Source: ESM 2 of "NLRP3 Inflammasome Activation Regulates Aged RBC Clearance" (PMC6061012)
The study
The authors culture human monocytic leukaemia THP-1 cells, treated with PMA for 48 h, with differently prepared human red blood cells (RBCs). They measure RBC uptake, inflammasome activation and cytokine production, with and without an NLRP3 inhibitor.

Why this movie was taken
It is one of three live-imaging movies of the phagocytosis assay, which used untreated RBCs, RBCs coated with IgG anti-D antibody, or RBCs from a donor of suspected Rhnull/Rhmod blood type. The caption does not say which RBCs are shown; the order in the text suggests untreated RBCs, but this is unsure. RBCs (1 × 10^5) were added to a dish of 1 × 10^4 THP-1 cells and photographed for 30 min at 37 °C in 5% CO2 on a DeltaVision system. The image is greyscale transmitted light, with no fluorescent marker described. There is one small square field on a black background. A tiny clock in the field is not reliably legible; the frame interval is not stated. Scale bar 10 µm.

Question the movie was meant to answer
How do THP-1 cells and RBCs behave towards each other during the observation, and are any RBCs taken up?

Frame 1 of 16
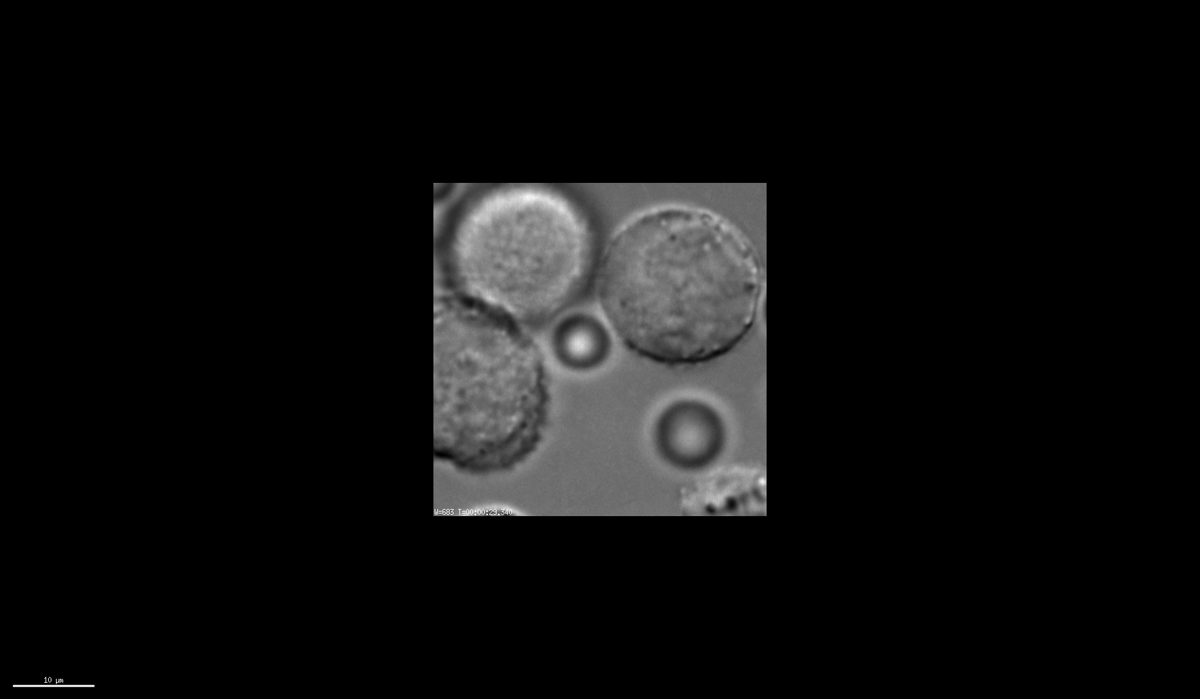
PMA-treated THP-1 monocytes, which PMA normally drives toward an adherent, macrophage-like state, are meeting human red cells, and the test is whether they recognise and engulf them. In macrophages generally, IgG on a red cell engages Fcγ receptors and drives an actin-rich cup around the target (PMC7948798), while red-cell CD47 signals through SIRPα to restrain uptake. Rhnull red cells lack or carry less CD47 (PMC7654641), hence the study's comparison. Digested red cells could also release haem and iron, one possible route to NLRP3 activation. Which red cells these are is uncertain.

At this point the partners are close, but no uptake is evident. Three THP-1 cells, roughly 17–20 µm across, are still rounded rather than spread, so their adhesion is probably weak or incomplete. The one at the left has an irregular, finely ruffled margin, suggesting active cortical actin, and a granular cell at the lower corner is mostly out of view. Two smooth, round bodies fit red cells: one of about 7 µm lies in the gap between the three THP-1 cells, the other, about 8.5 µm, is free in the medium. The first is near enough to touch, but no cup or extension surrounds it, and proximity in one focal plane does not prove binding. Their differing sizes and centres may reflect shape, tilt or focal height.

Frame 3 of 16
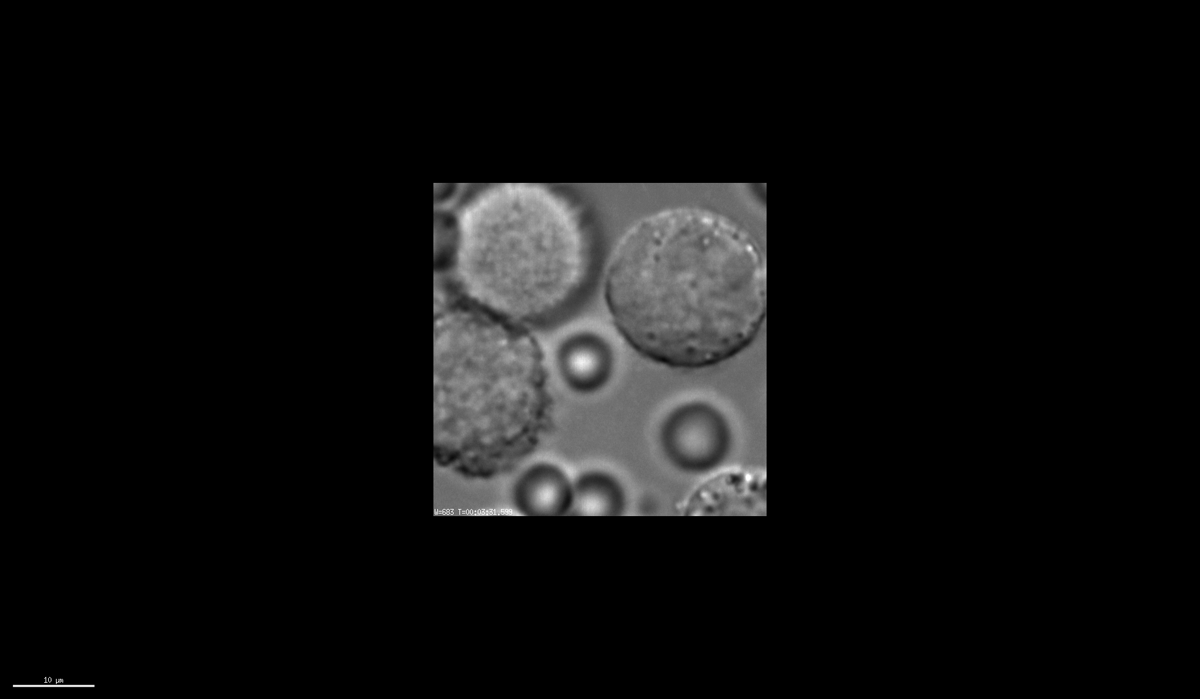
The red cells are still arriving and drifting past the THP-1 cells rather than being held by them. Over about three minutes by the clock, the red cell in the gap moves some 2–3 µm out of the crevice and stays round. Midway the upper THP-1 cell itself shifts nearly 2 µm toward it and then back, and only then does the red cell's upper edge darken. That looks like brief contact or optical overlap by a loosely held cell, and the two are then clearly separate. This weakens the idea of stable binding: a receptor-anchored target would usually follow the cell or be drawn in.

More red cells come into view, including two side by side just below the left THP-1 cell and dark rounded edges beside the upper one. Settling or gentle convection probably delivers them, since red cells cannot crawl. The left THP-1 cell keeps reshaping its fine ruffles, consistent with active cortical actin, but none extends into a cup around a red cell. No uptake is visible; contact out of this focal plane cannot be excluded.

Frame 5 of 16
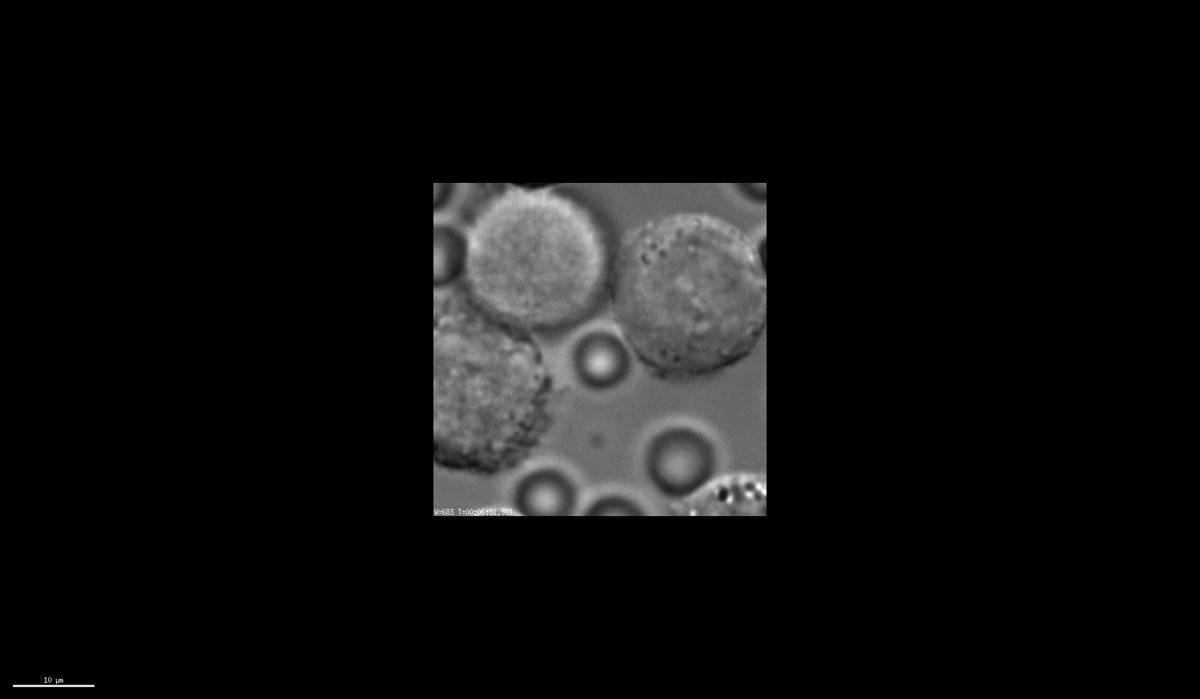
The red cells keep meeting new THP-1 cells without visibly triggering engulfment. Over three minutes by the clock, the one in the gap shifts about 2 µm to the edge of the right-hand THP-1 cell and stays close. The larger free red cell travels 3–4 µm to the granular cell, where its lower edge looks briefly flattened, from contact or overlap, before appearing rounder again. Both remain outside, with no visible cup, so this is contact at most. The paired red cells separate, so they were not firmly stuck together.

The upper THP-1 cell also moves about 2 µm, and its right-hand neighbour drifts more than 1 µm the same way, so the space between them narrows only because the upper cell moves further. Both stay round. A spread macrophage would usually crawl with a leading lamella, so these two are probably loosely attached and being nudged or carried, whereas the left THP-1 cell hardly shifts and seems better held. The red cells move in different directions, arguing against a single uniform current; local convection and jostling are likelier. The left THP-1 cell still ruffles, with a faint wisp at its margin, but captures nothing.

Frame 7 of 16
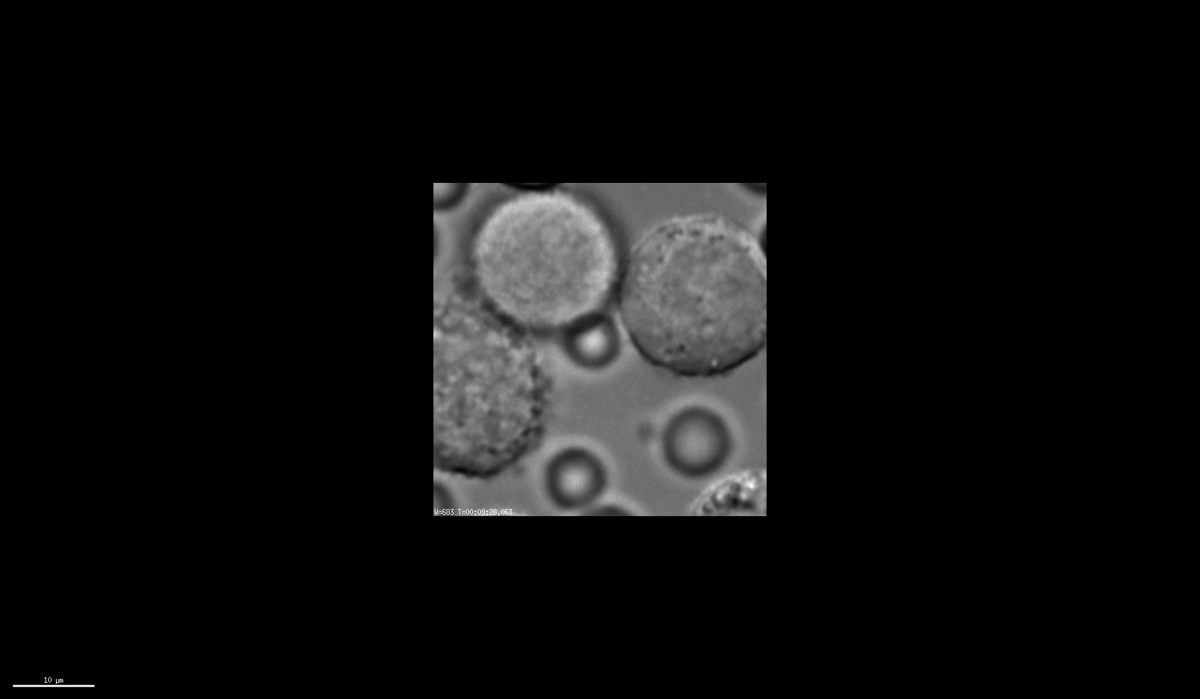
The closest encounter so far is between the gap red cell and the upper THP-1 cell, but it is still contact or overlap rather than engulfment. The red cell stays beside the right-hand THP-1 cell for about 90 s, then moves 3–4 µm the other way in the next 90 s. Its upper rim now looks flattened and dark against the upper THP-1 cell. No paired extensions flank it, as a phagocytic cup would. It may be pressed against that cell or tucked beneath its rounded side, where overlap would also darken the rim. A similar darkening earlier reversed, so whether it stays put matters.

The larger red cell leaves the granular cell, moving about 3 µm into open medium, so that contact was not durable. Another travels 4–5 µm past the left THP-1 cell, whose ruffles do not reach for it. Such brief encounters suggest weak or absent adhesion, though they cannot identify the red-cell type. The upper THP-1 cell shifts another 1–1.5 µm and its right-hand neighbour moves almost as far in the same direction, both still round. They are therefore drifting together rather than closing on each other, as loosely attached cells in a gentle local flow might.

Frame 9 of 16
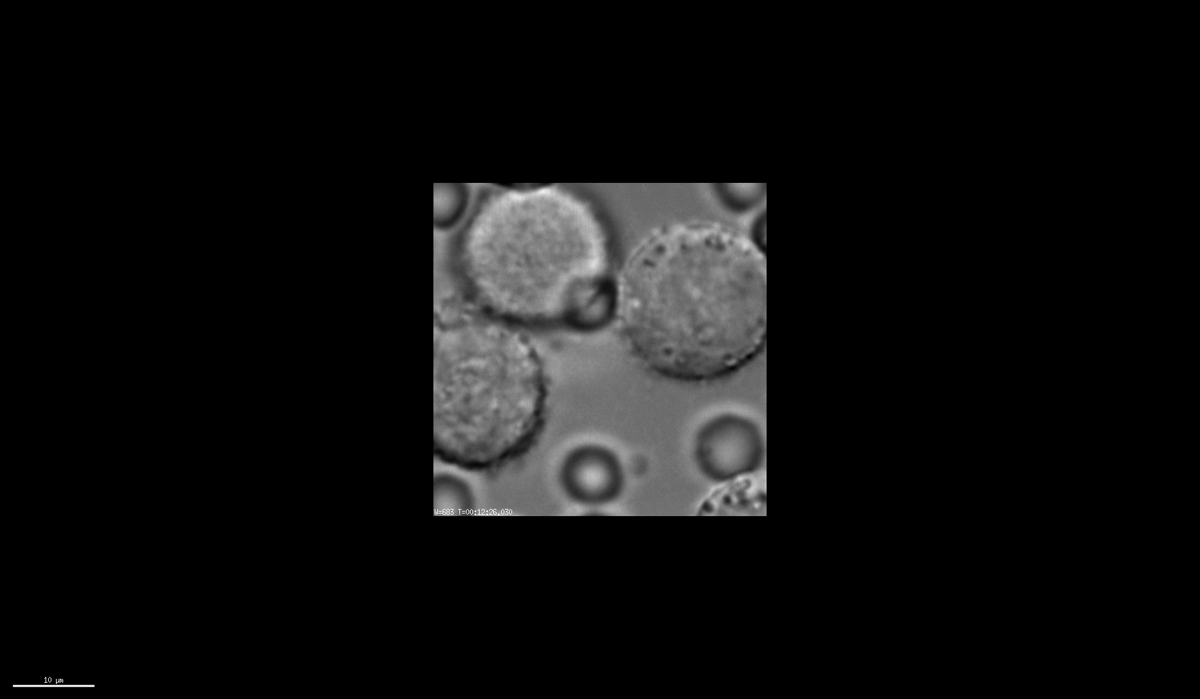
The red cell in the gap stays with the upper THP-1 cell and moves inward over its edge, making this the strongest candidate for uptake so far. It travels about 2 µm in 90 s, then another 3 µm. The THP-1 cell shifts only about 1.5 µm, so the red cell has gained on it while also slipping around its margin. The THP-1 edge now bends around the overlap, and a dark slit crosses the red cell. This fits a membrane pocket forming and squeezing the target, but a red cell tilting or sliding beneath the overhanging, rounded cell could look the same. Its outer rim remains exposed, so engulfment is not complete.

The larger red cell returns to the granular cell within 90 s and stays there with a flattened lower edge, suggesting renewed contact or overlap without a cup. Another passes freely, so capture, if it is happening, is selective or just depends on sustained contact. The left THP-1 cell still ruffles without catching anything.

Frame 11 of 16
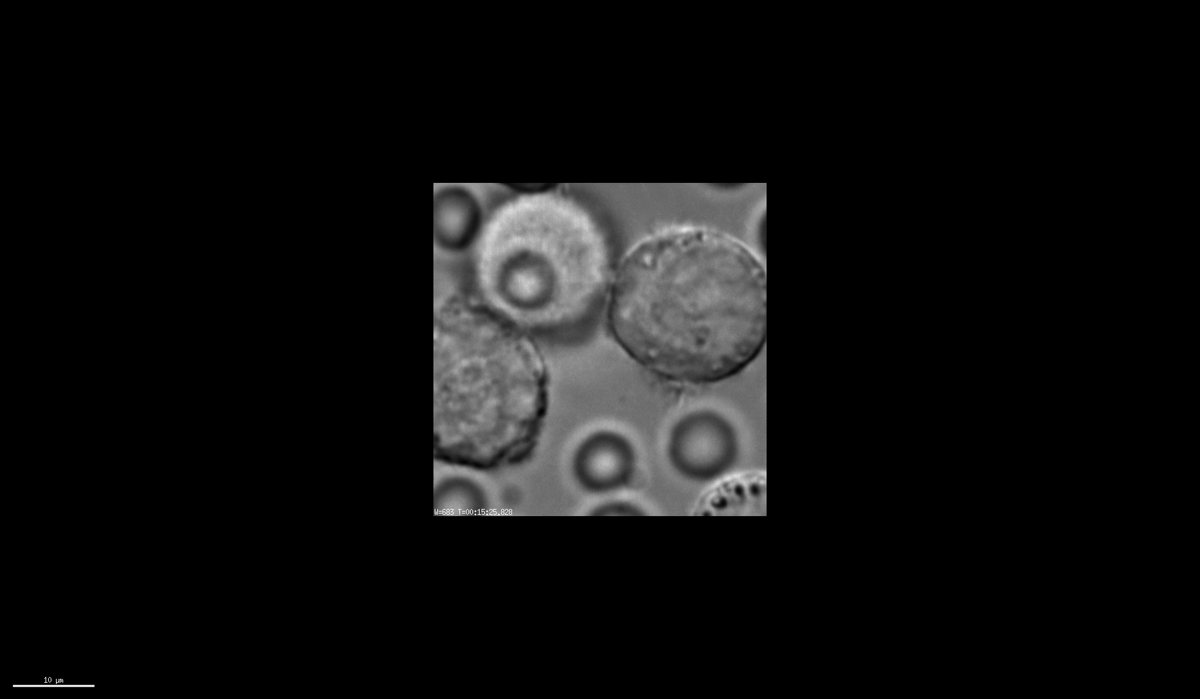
The red cell has now passed fully within the outline of the upper THP-1 cell, but this looks more like slipping beneath or over it than completed engulfment. It moves about 2 µm in the first 90 s with its outer rim still exposed, then about 7 µm in the next 90 s while the THP-1 cell barely shifts. It emerges round and pale-centred, like the free red cells, with no cup or sealing membrane seen. The THP-1 cell's blurred edge suggests it sits out of focus, perhaps raised, leaving room underneath. The slit and bent edge have vanished, which fits passing overlap. It does not exclude uptake, though: in mouse macrophages, complement receptors can let red cells sink in without a cup, squeezed at the entry point and rounded again once inside (PMC7948798). Moving with the host or losing its shape would support uptake.

The larger red cell again leaves the granular cell, moving about 3 µm, so that contact was reversible. Another red cell now rests against the far margin of the upper THP-1 cell, unenclosed. The right-hand THP-1 cell extends a fine fringe from its lower margin, probably actin-based ruffles or filopodia, but no red cell is caught.

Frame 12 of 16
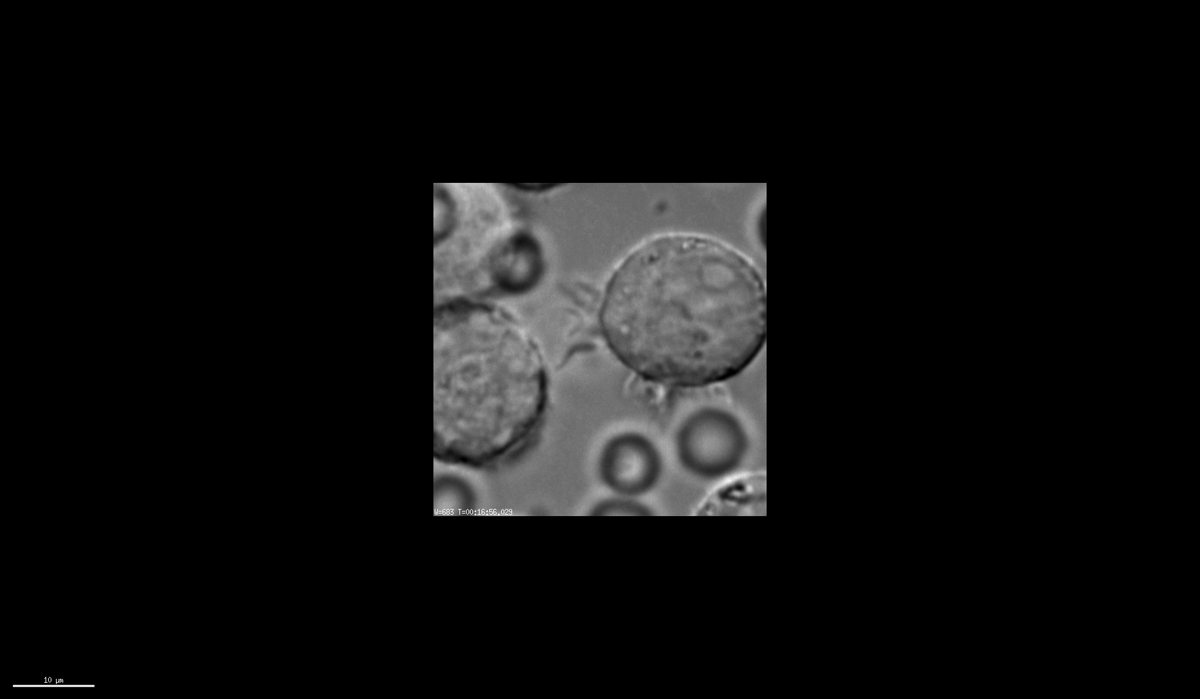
The upper THP-1 cell drifts away and leaves its red cell behind, which argues strongly against engulfment. Over about 90 s the THP-1 cell moves roughly 12 µm, sliding along the upper side of the left THP-1 cell, while what appears to be the same red cell shifts only 2–3 µm and now protrudes from the trailing edge, again with a dark slit where the two overlap. A phagosome would have travelled with its host, so the red cell was most likely beneath or above it, and the internal phagosome left open earlier is now unlikely. A second ring now shows inside the host's outline, about where another red cell had been resting against its far margin, so the THP-1 cell has probably just moved over or under that one too. That speed, without a leading lamella, suggests a poorly attached cell being carried or rolled rather than crawling.

The right-hand THP-1 cell now shows thin projections, up to about 5–6 µm, on the side its neighbour vacated, and a thicker fringe below. These are probably actin-rich ruffles or filopodia; those facing the gap could instead be tethers left by separation. None encloses a red cell, although two lie nearby. A smooth round body of about 4 µm inside this cell is too small for an intact red cell here and is more likely a vacuole or nuclear feature.

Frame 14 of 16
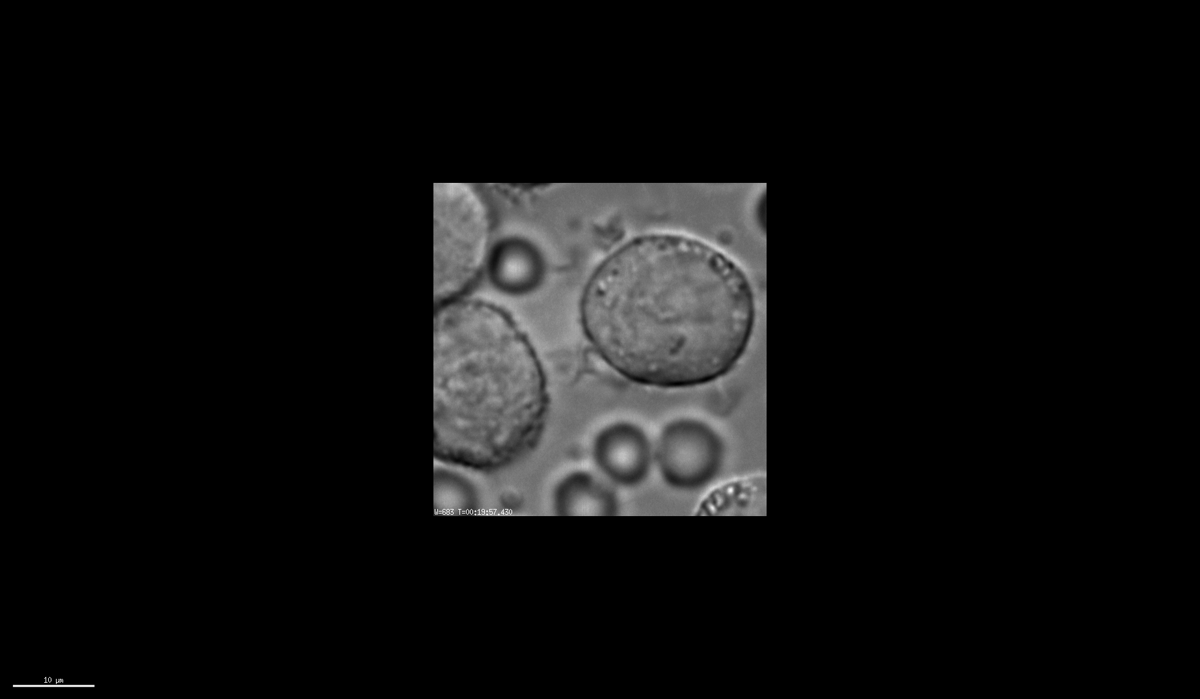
The red cell left behind by the upper THP-1 cell is now fully clear of it, which makes uptake in that encounter very unlikely. Over three minutes by the clock it barely moves, while the THP-1 cell withdraws another 3 µm or so. It regains a smooth, round outline with a pale centre, so its earlier distortion was probably overlap, and any remaining edge contact is not pulling it along. The second ring that overlapped the same THP-1 cell is no longer in view, so its fate is unknown.

The right-hand THP-1 cell moves about 2 µm into the vacated space and changes its projections within 90 s: first spikes on its upper flank and a straight one mid-flank, then a frilled patch off its upper shoulder and a forked process lower down. Such turnover suits dynamic actin-rich protrusions, although rolling or focus could contribute. None captures a red cell. The two red cells below it drift together until nearly touching, and a third approaches; this could be chance crowding or weak aggregation.

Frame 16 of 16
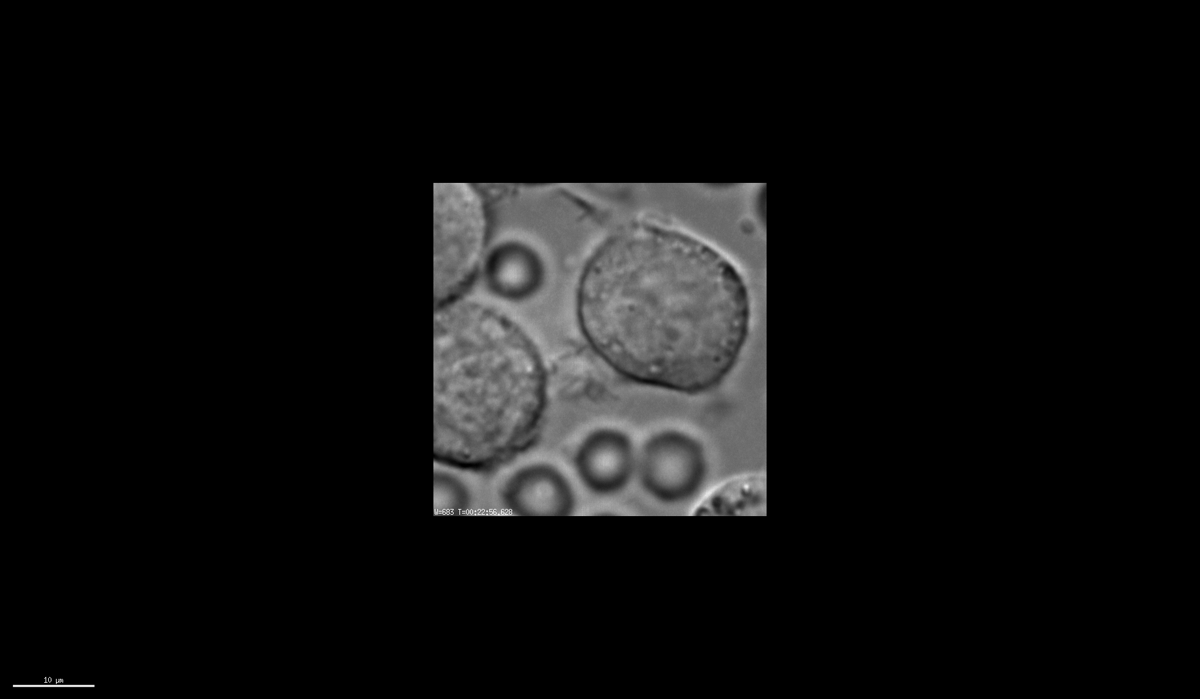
The right-hand THP-1 cell is actively remodelling its surface, but it still engulfs nothing. Within 90 s its forked process gives way to a broad, thin veil that spans most of the roughly 6 µm gap, its far edge almost meeting the left THP-1 cell, while the right-hand cell's outline turns angular. Ninety seconds later the veil is diffuse, and a bright fold appears on the cell's opposite, upper side, with dark wisps beyond that shoulder. This is probably actin-driven ruffling, perhaps an attempt at spreading, though the left THP-1 cell may contribute to the veil. It contains no red cell, so it looks like exploratory membrane rather than a phagocytic cup.

The red cell left behind stays round beside the upper THP-1 cell, shifting only about 1 µm to and fro. Of the three red cells below, the third drifts almost 6 µm away, so that crowding was by chance; the other two shift 2–2.5 µm together, through shared flow or weak association.

By about 23 min, no uptake has been seen through to completion. Since the THP-1 cells can form protrusions, poor recognition or weak attachment is a plausible limit. In mouse macrophages, IgG-coated human red cells are cupped within 2–3 min (PMC7948798), so these long, cup-free encounters suit uncoated red cells better, but they cannot identify them, and uptake outside this small field or plane remains possible.

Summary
PMA-treated THP-1 cells would normally need to hold a red cell long enough for receptors to draw membrane around it or let it sink in. Here that sequence stops at contact. At 0:29 three rounded THP-1 cells surround a gap holding one red cell; by 6:31 more red cells have arrived, probably by settling and convection, and they touch and leave without cups forming.

From about 9:30 the gap red cell lies against the upper THP-1 cell. At 12:26 it overlaps that cell's margin and looks dented, and by about 15:26 it lies wholly within the outline. At 16:56 the THP-1 cell has moved roughly 12 µm away and what appears to be the same red cell protrudes from its trailing side. It is clear and round from about 20 min to 22:56, so it had probably slipped beneath or above the cell. Meanwhile the right-hand THP-1 cell puts out thin projections, plainest from 16:56, and a broad veil near the end, catching nothing.

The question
The movie answers partly. THP-1 cells and red cells meet repeatedly but reversibly, and no completed uptake is seen in about 23 min. The key evidence is the gap red cell: overlapping the upper THP-1 cell in frame 9, within its outline in frame 11, left behind in frame 12, and separate and round in frames 14 and 16. The absence of a cup alone would not settle it, because complement-receptor uptake can proceed by sinking (PMC7948798); being left behind is the stronger argument. In frame 12 the same THP-1 cell also overlaps a second red cell, probably by moving across it. The larger red cell's returns to and departures from the granular cell (frames 5–11) agree.

Few cells, a single focal plane, 90 s gaps and red cells leaving the field limit the conclusion. The movie also ends before the stated 30 min. In mouse macrophages IgG-coated human red cells are cupped within 2–3 min (PMC7948798), so cup-free contact suits uncoated red cells, but the frames cannot identify the red-cell type or show why uptake failed.

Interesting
First, the THP-1 cells stay largely rounded; the upper and right-hand ones drift to and fro together by 1–1.5 µm while the left one hardly shifts, and the upper one later moves rapidly without a leading lamella. The two are probably poorly attached. Elsewhere, 48 h of PMA left most THP-1 cells adherent and stellate or spindle-shaped (PMC9817155), and a companion movie includes flattened cells beside rounded ones. Moderately sure; incomplete differentiation, recent replating or stress could explain it. Adhesion and CD11b staining, a viability dye, and uptake of IgG-coated beads would show whether these cells are competent.

Second, the right-hand THP-1 cell shows its largest projections facing the gap after its neighbour leaves, then becomes angular (frames 12–16), although a fine fringe was already present below it. Loss of contact might release protrusion, or separation might leave membrane tethers. Low confidence, from one cell; F-actin imaging while a neighbour is pulled away by micropipette would separate these.

Third, the gap red cell moves about 10 µm between frames 9 and 12, largely before the upper THP-1 cell moves the same way, then stays almost still while other red cells drift. Local flow, then weak attachment to the dish or cell, could explain this. Low confidence; tracer beads, z-stacks and gentle shear would test it.

